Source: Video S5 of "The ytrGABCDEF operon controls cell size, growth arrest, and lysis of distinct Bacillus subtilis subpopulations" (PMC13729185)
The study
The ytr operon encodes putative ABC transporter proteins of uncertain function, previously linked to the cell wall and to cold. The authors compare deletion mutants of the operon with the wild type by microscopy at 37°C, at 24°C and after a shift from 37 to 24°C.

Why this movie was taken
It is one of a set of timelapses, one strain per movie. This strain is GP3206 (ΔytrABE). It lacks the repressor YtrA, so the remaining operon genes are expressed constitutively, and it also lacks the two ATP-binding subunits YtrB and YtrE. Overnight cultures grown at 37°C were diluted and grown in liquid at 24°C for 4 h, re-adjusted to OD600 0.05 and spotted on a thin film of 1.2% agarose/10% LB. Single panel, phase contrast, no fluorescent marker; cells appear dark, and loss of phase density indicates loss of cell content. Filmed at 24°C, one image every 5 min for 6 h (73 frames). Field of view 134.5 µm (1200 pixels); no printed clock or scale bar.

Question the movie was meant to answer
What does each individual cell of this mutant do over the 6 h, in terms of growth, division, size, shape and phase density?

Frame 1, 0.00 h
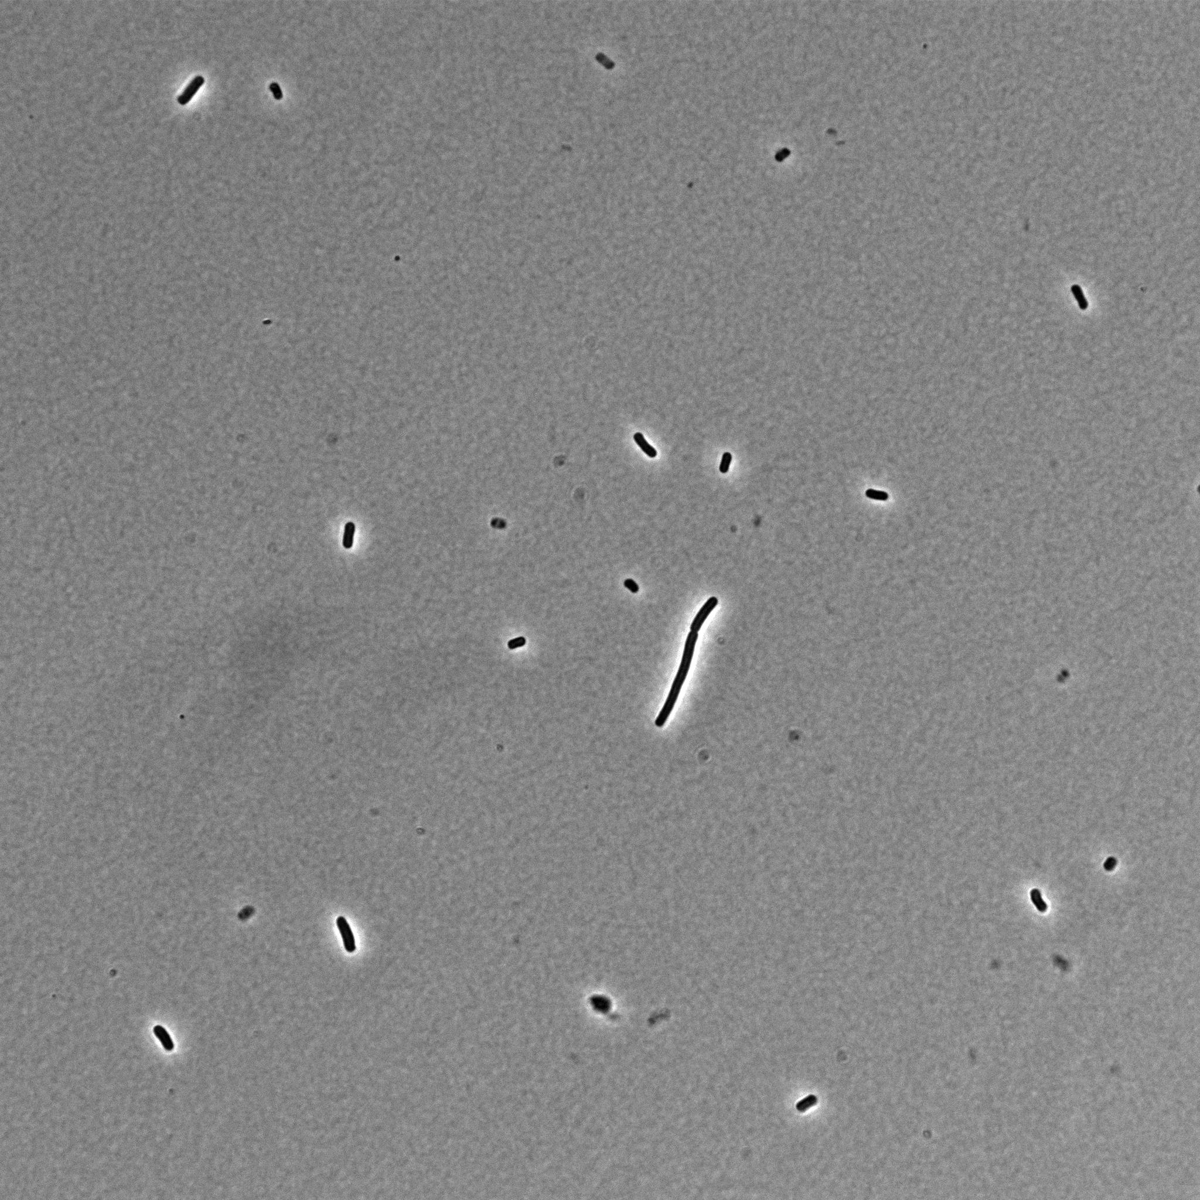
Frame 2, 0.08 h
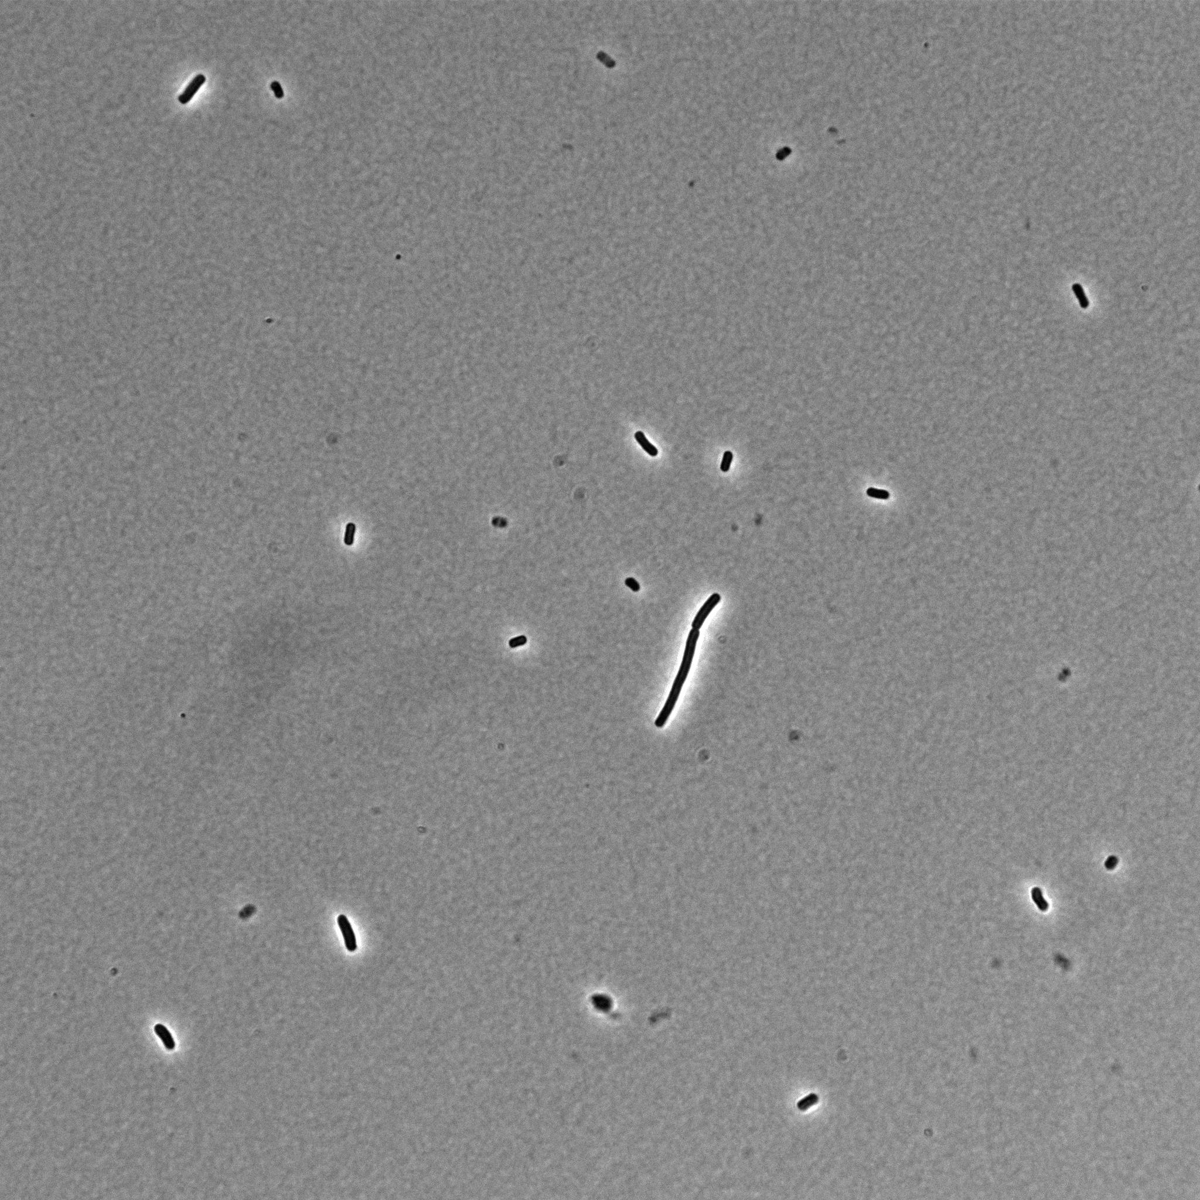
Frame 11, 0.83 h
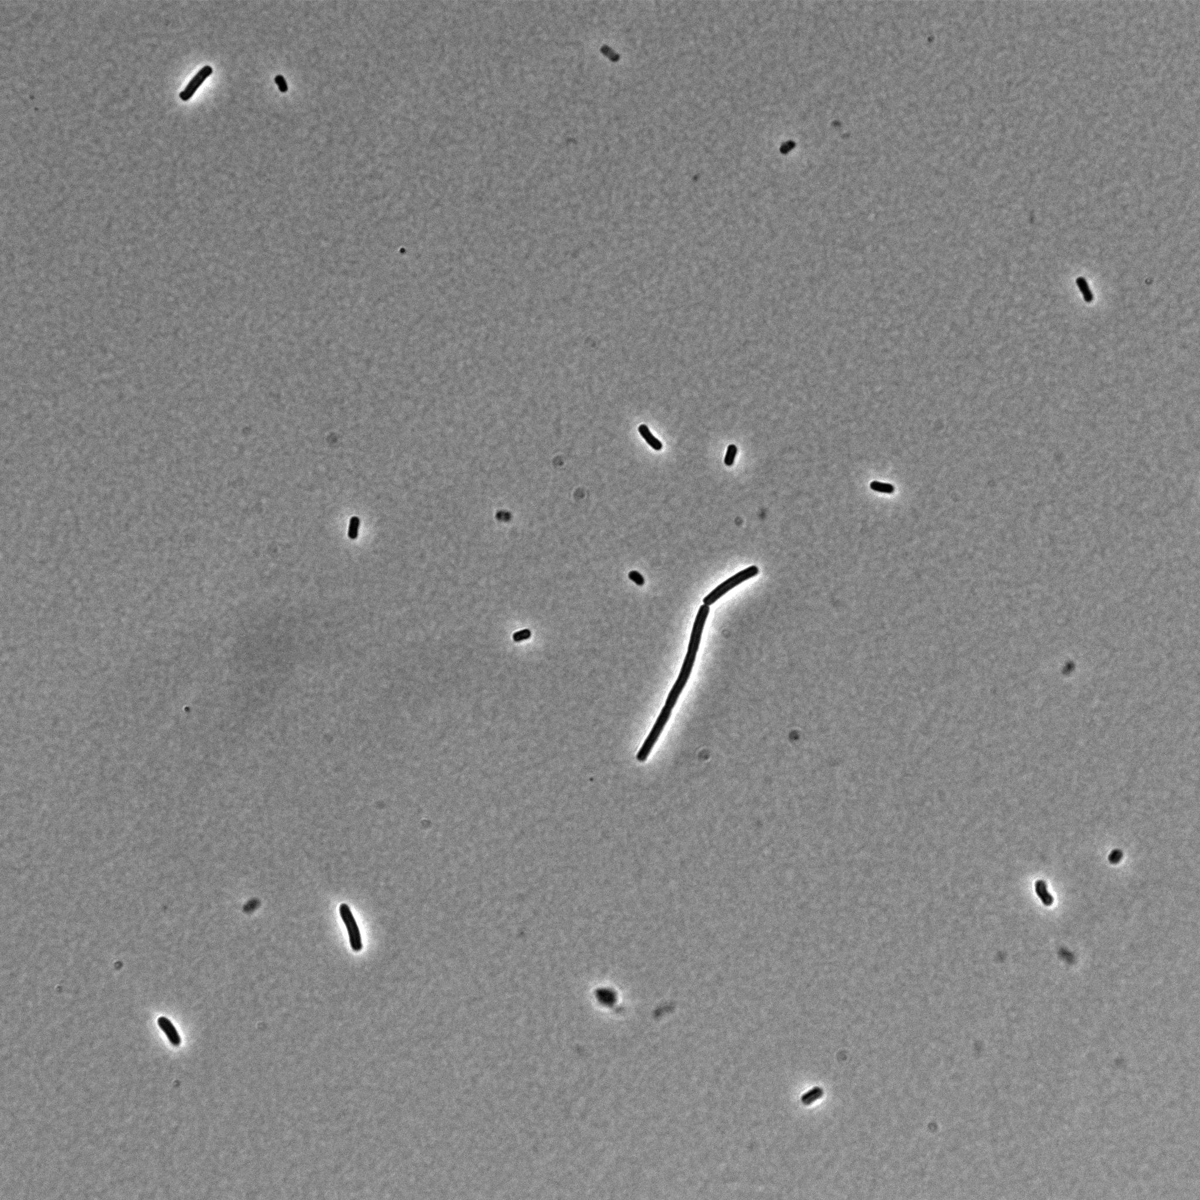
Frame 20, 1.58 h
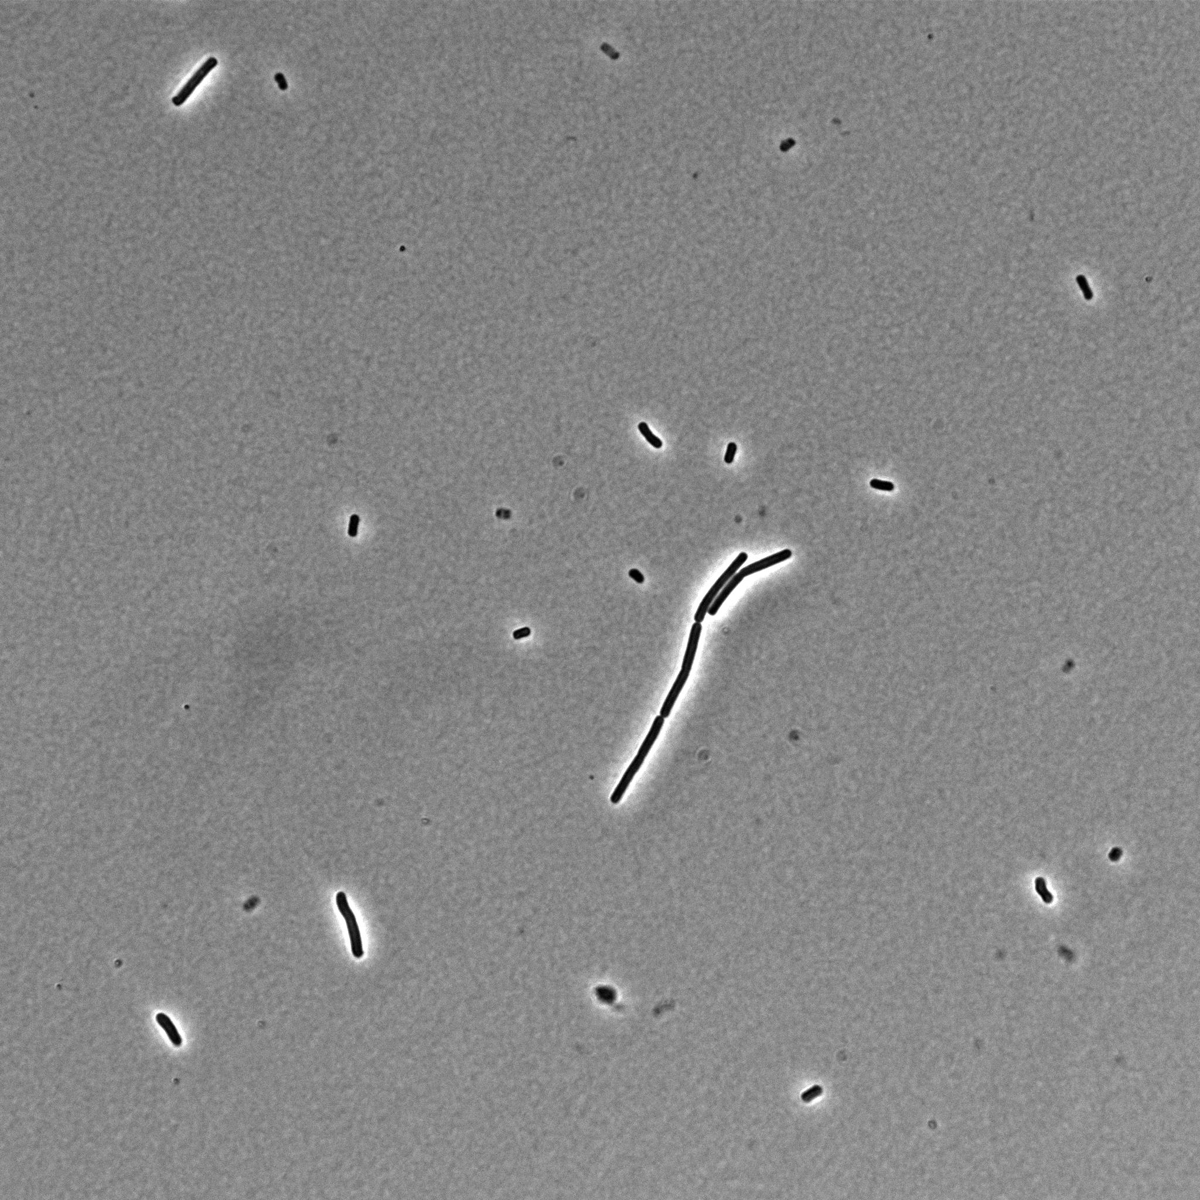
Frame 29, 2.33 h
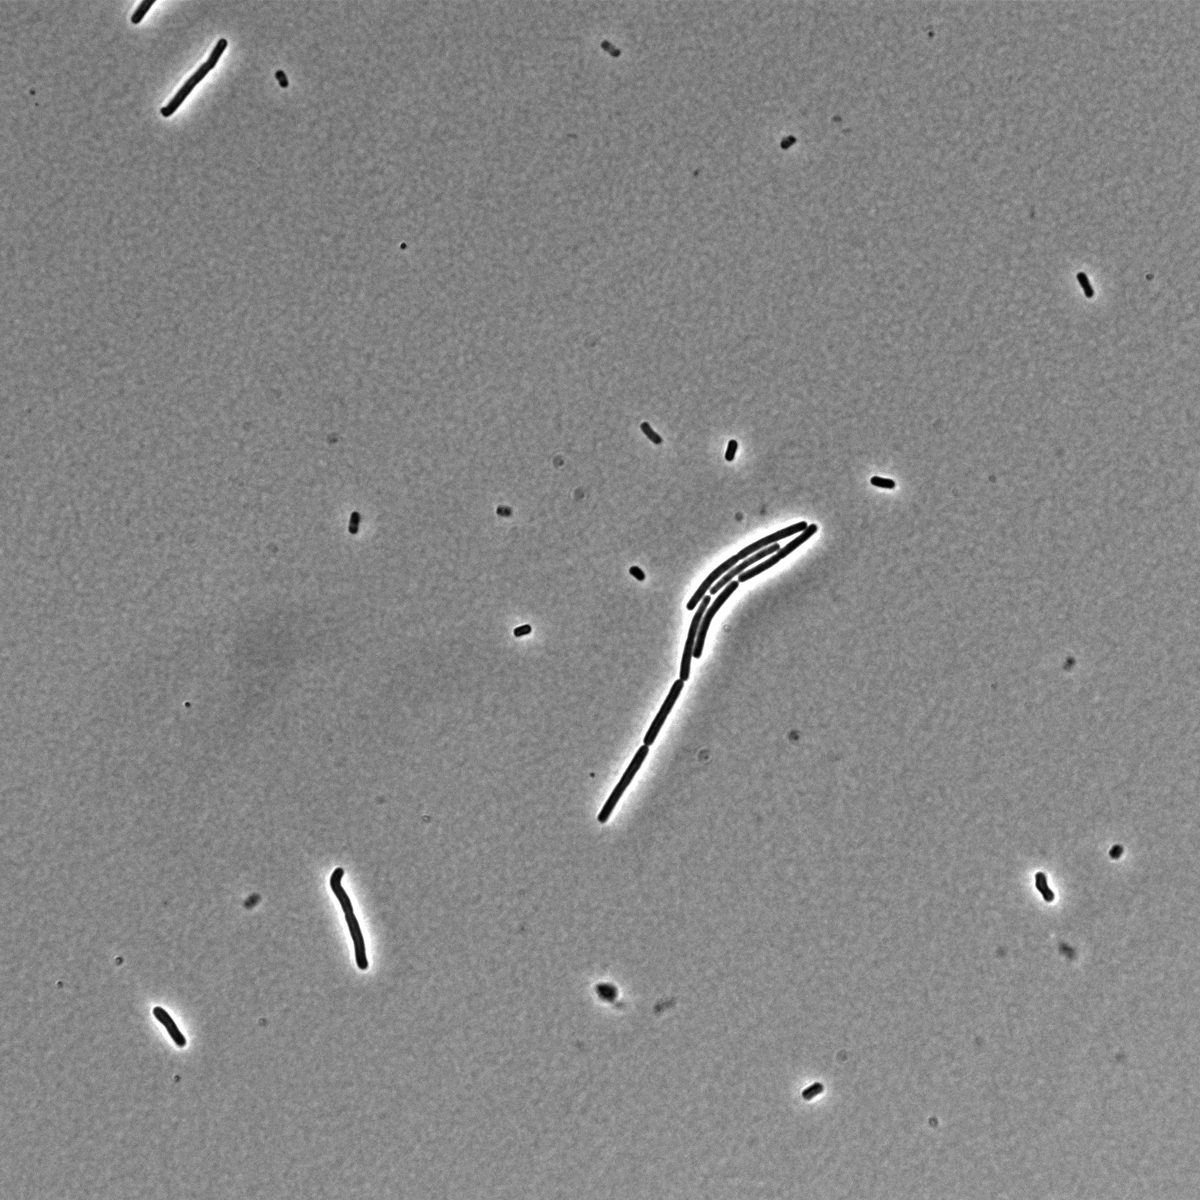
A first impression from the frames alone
Two-step collapse: a rod contracts more than two hours before it loses phase density. Seen: the rod shortens from about 2.9 to 2.4 µm between frames 1 and 2 and stays dark. It does not recover, then pales between 2.25 and 2.33 h without shortening again. Inference: turgor or ions may be lost first through a membrane leak while macromolecules stay inside, and the envelope fails later. A second rod contracts and pales in the same 5 min, so the two steps can be separate or coupled. The background does not predict a long-lived, shrunken but dense state. Such cells would be counted as intact by phase density alone. Caveats: one cell, one 5-min interval, and the shrinkage falls just after spotting, so a tilt or settling change is possible.

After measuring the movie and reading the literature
One bacterium shrinks hours before it empties
One mutant Bacillus rod abruptly lost about a sixth of its length, stayed dense for over two hours without growing, and only then lost its contents; this resembles a known kind of slow death in which pressure goes first, but it was seen in a single cell and pressure was not measured.

No test of cause exists in these files: there is no potential or permeability dye and no osmotic reference. What follows separates what is seen in one rod from what is inferred.

Seen. The rod left of the chain contracts between the first two frames, from 2.89 to 2.44 µm, and narrows by 5-8%, while the other well-segmented rods change length by 2% or less. Both poles retract equally and the new length holds for the rest of the movie. About 2.25 h later the rod pales within one interval with no length change. Tilt, defocus, loss of one end and tracking error do not account for this. It is 1 of 23 tracked objects. Of three rods that clearly go from dark to pale, this one contracts long before, a second contracts (-17%) in the same interval, and a third pales slowly with no contraction.

'Stays dark' needs qualifying. At contraction the centre becomes paler and the halo drops by a fifth. The centre and integrated depth then recover while the halo keeps declining. These proxies disagree, so phase contrast cannot say whether only water and ions, or also macromolecules, left first.

Inferred. A stretched wall springing back when turgor is lost, with contents lost later, fits best. The similar contraction of the second rod supports it. The match to published osmotic shrinkage is only rough: width falls by a quarter to a third of the surface change, against about half reported. Because the event falls in the first interval after spotting, handling may have triggered it.

Not repeated. None of four tracked movies gave a second example, and only ΔytrAB and ΔytrAE had enough isolated cells for even a weak test. The one abrupt paling in ΔytrAE showed no length step in its doublet.

In the source. Fig. S11B appears to be this very rod, shorter but dense in its middle panel and a ghost in the last. The caption says only that small cells eventually lyse, and the text read does not discuss contraction. The panel's 160 min label conflicts with the video, where the rod pales at 140 min.

In the literature. Turgor loss with a dense intermediate, followed minutes to hours later by lysis, is known under antibiotics, and abrupt shrinkage with partial mass loss is known in B. subtilis under wall inhibitors. What is left is one drug-free example in a ytr mutant, and a caution that a cell can look intact by density after shrinking. Whether other 'small cells' are deflated is untested, and two dense small rods that still elongate speak against it as a general account.

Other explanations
1. Osmotic or handling shock on spotting that permanently deflated one weak cell (about 20%). For: timing. Against: no other rod changed. It may be the trigger of turgor loss rather than an alternative.
2. Tilt or focus change (about 5%). Against: -15.5% by tilt needs roughly 32 degrees, would not narrow the rod or leave both ends sharp; defocus moves edges equally, yet length fell 0.45 µm and width about 0.08 µm; the ghost keeps 2.44 µm; neighbours unchanged. For: the transient pale centre.
3. Collapse of one compartment of a septate rod (about 3%). For: a pale band in the ghost may mark a septum. Against: both poles moved in equally.
4. Tracking or threshold error (<2%): visible by eye in a check and stable for 72 frames.

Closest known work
PMC8055701 (opened at passages) is nearest: under antibiotics E. coli, with a similar phenotype in B. subtilis, loses turgor, the cytoplasm condenses, and about 90% of condensed cells lyse minutes to hours later. Same: two-step death with a dense intermediate. Differs: drug-induced, mainly E. coli, cytoplasm fragments or retracts from the wall.
PMC9437589 (opened at passages): after wall inhibitors some B. subtilis cells abruptly shrink and lose part of their mass; many resume growth. Same: abrupt shrinkage on a pad. Differs: drug-induced, often reversible.
PMC13729164 (opened at passages): sister YtrG paper; small-cell lysis, no contraction in the passages read.
PMC13729185: source.
Left as new: one drug-free example in a ytr mutant with its 2.25 h delay.

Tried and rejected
First tracker attempts gave no output (probably memory) and were rewritten. The contraction list contains many false hits from chain division, colony engulfment, specks and fixed dirt recurring across movies; only cells 9 and 5 are isolated rods with a clean step. Cell 10 at frame 57 coincides with the colony's arrival. Paling calls at frame 22 in ΔytrAB hit four cells together with a 4% common-mode step and were treated as imaging. Halo and integrated depth were tried as dry-mass proxies; they disagree after contraction, so no mass claim is made. An earlier statement that width fell by half as published was dropped: the published ratio is to surface area, and here it is a quarter to a third.

